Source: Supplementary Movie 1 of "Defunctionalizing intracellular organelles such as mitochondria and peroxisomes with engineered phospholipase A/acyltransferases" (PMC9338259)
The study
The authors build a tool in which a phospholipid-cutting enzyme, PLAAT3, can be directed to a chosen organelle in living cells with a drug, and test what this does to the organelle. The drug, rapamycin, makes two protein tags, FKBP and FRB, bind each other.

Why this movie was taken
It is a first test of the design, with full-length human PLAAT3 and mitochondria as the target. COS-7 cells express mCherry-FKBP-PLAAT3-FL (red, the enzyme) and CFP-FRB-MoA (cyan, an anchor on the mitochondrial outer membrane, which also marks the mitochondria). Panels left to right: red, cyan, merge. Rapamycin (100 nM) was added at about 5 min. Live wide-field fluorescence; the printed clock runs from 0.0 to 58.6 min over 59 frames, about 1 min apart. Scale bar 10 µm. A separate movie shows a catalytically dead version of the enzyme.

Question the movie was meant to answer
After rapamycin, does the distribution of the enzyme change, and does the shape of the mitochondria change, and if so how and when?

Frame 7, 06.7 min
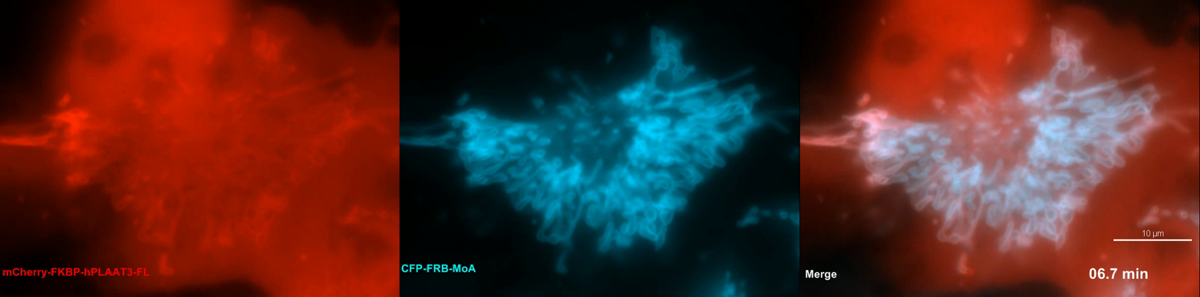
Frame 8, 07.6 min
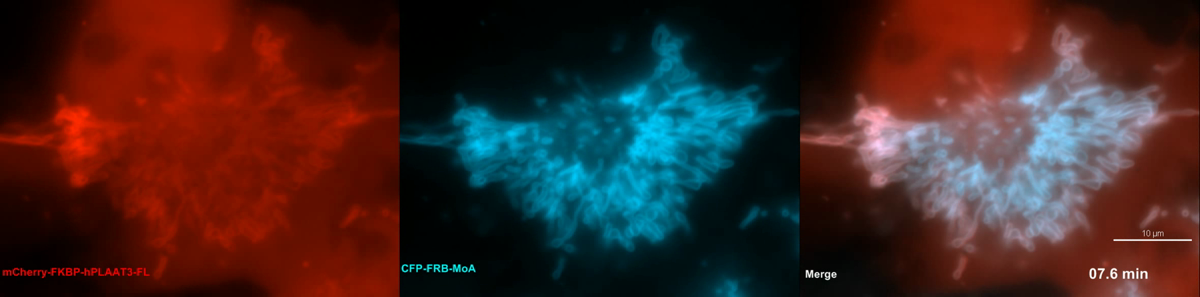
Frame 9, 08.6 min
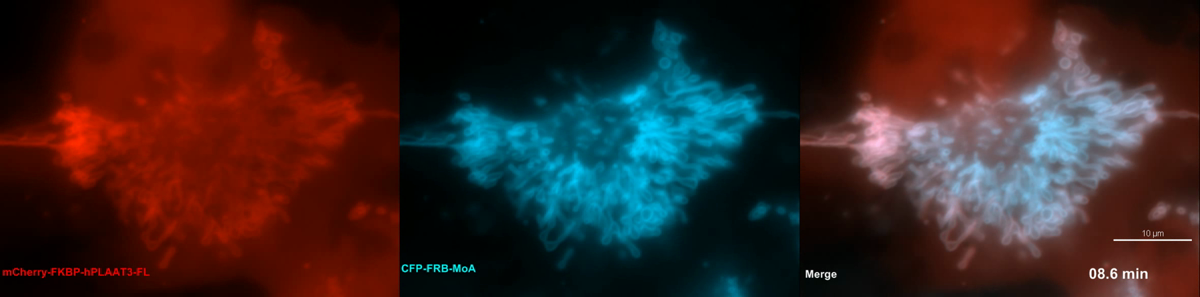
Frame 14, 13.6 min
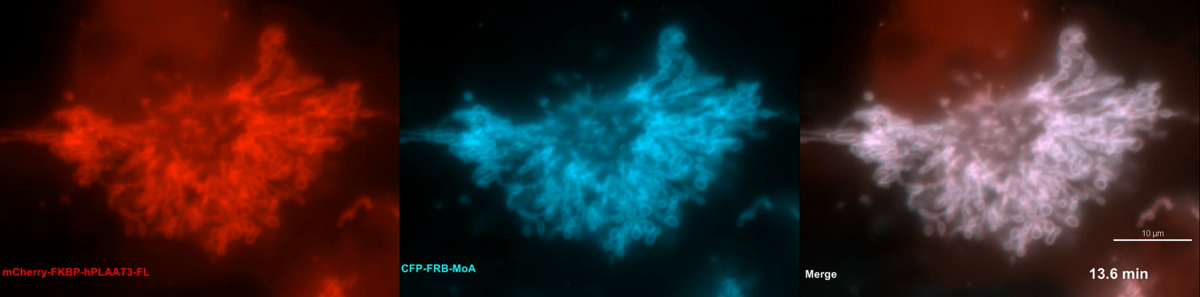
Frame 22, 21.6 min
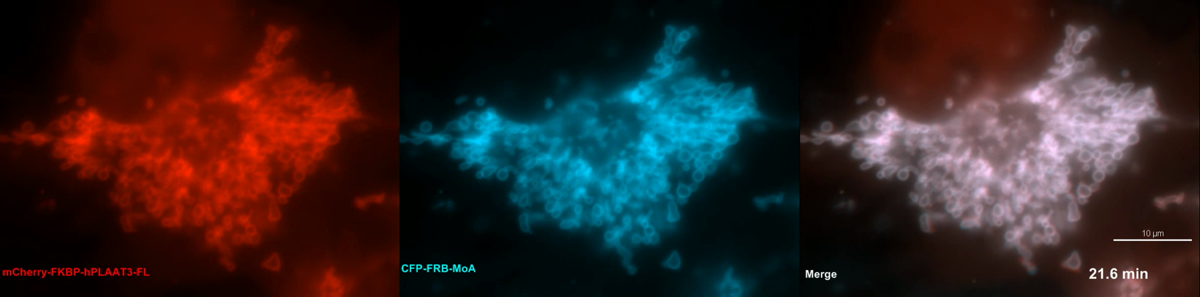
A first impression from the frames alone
Recruited PLAAT3 is followed, after a lag, by tubules becoming single-rimmed hollow spheres. Seen: PLAAT3 joins the anchor over about 6-13 min. Sustained rounding builds from about 10-13 min and is close to cell-wide by 37.6 min. Early loops exist, but the sphere population is new. Knowledge: ordinary fission gives short pieces of similar width, whereas many of these bodies are wider than the tubules and have a thin rim. Inference: a lipid-damage threshold or gradual swelling separates enzyme arrival from shape failure. The notes report that the lipase-dead control stays tubular, which argues against tethering alone.

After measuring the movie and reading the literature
Recruited lipid-cutting enzyme turns mitochondria into spheres
In this one cell the lipid-cutting enzyme coats the mitochondria within a few minutes of the drug, and over the next half hour the tubes become round, thin-rimmed bodies; a dead version of the enzyme coats another cell's mitochondria as well but leaves them tubular, as the paper itself reports.

What is not tested comes first: no movie here measures lipids or follows single mitochondria in many cells with the full-length enzyme, so why there is a lag stays open.

What is seen is clear. After rapamycin, PLAAT3 leaves the cytosol and coats the mitochondria; red and cyan fine structure go from anticorrelated to matching between frames 6 and 12-14. The mitochondria change shape on a slower clock. Closed rings number 3-8 per frame through frame 11, 10-18 in frames 13-21 and 38-50 by frames 29-37, and the rise holds at four detector settings. Enlarged views show two-edged tubules turning into capsules, beads and round thin-rimmed bodies, some about 1.8-2 um across. This is one cell. Counts come mostly from its uncrowded edge, early counts sit at the detector's noise level, an automatic width test failed its control, and a single rim is only the outline of an outer-membrane label.

The control carries the interpretation. In Movie 2 the dead enzyme reaches its mitochondria just as fully (correlation 0.90-0.93 from frame 7), yet rings do not rise over 69 min. Across the movies opened, 3 of 3 with active 18TM round up and 2 of 2 with dead enzyme do not. Fig. 1d counts many cells and agrees. Depolarisation is an unlikely trigger: with 18TM, TMRE falls mainly after roughly 30 min, later than most deformation. Drp1 is not needed for fragmentation, although the knockout images show mostly small fragments rather than obvious hollow spheres.

Rounding reaches half its final level about 14-20 min after enzyme arrival and builds gradually, which fits accumulation better than one cell-wide switch; staggered switches in single mitochondria would look the same. One small extra: the left arm gets enzyme first (90% at 7.6 min against 10.6-11.6) but does not round first (25.6 min against 21.2 and 27.2). Overlapping intervals and uneven crowding in one cell make that a hint only.

The source paper reports the finding outright: the text says mitochondria are fragmented and swollen within 30 min, Fig. 1b prints this cell, and Fig. 1d scores active against dead enzyme. For 18TM it plots the lag in 93 cells and adds outer-membrane staining, lipid, Drp1 and EM tests. The nearest outside result, uncoupler-induced spheroids (PMC5762872), looks similar but is faster.

Verdict: a true observation and the experiment's intended result. Activity-dependence is supported, the threshold idea is untested, and almost nothing is new.

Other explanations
1. Tethering, rapamycin or light alone: against, Movie 2 and Fig. 1b,d. About 2%.
2. Ordinary Drp1 fission alone: against, bodies wider than tubules, and Drp1-knockout cells still deform with 18TM. Caveat: the fibroblasts in Supplementary Fig. 11 show mainly short fragments and dots, few obvious hollow spheres, so it tests fragmentation better than this exact shape. About 3%.
3. Depolarisation collapse: for, CCCP makes ring-like spheroids without fission (PMC5762872). Against as trigger: CCCP acts within minutes; in Fig. 3b the TMRE of 3 of 3 plotted 18TM cells stays near its start until roughly 30 min and then falls, after most 18TM deformation (median 14.4 min). Not measured with full-length enzyme. About 7% as main contributor.
4. Curled or cup-shaped bodies rather than spheres: the late population has closed circular outlines over many frames, but there is no z-stack, and EM exists for 18TM only, done once. About 10% for a large share.
5. Focus or detector artefact: against, stable sharpness and flat control. Under 2%.
6. Lag set by local arrival time only: against, the left arm is recruited first but does not round first; crowding differs between regions.

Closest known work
Nearest: PMC9338259 (opened; source paper), same result in the same cell, with staged kinetics for 18TM. Left as new: only the by-region timing in one full-length cell.
PMC5762872 (opened, passages): CCCP turns tubules into ring-like spheroids within minutes, Drp1-independent; differs in trigger, speed and indented 3D shape.
PMC12211560 (opened, passages): model in which less folded inner membrane gives rounder mitochondria; no phospholipase.
The mouse PLAAT3 mutant that swells and fragments mitochondria in two days, and venom PLA1 swelling isolated mitochondria, are cited by the source (refs 20, 15); not opened.

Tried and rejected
First ring detector fired everywhere in both cells: discarded. Automatic two-edge tubule width gave 1.8-2.05 um in every frame and in the thin-tubule control: no specificity, so widening rests on rough hand readings. One script ended without output and was split into checks. A neighbouring cell as the source of the upper-left red area was dropped: it looks like this cell's nucleus with nucleoli, emptying from 178 to about 30 (inference, bleaching or display change may contribute).

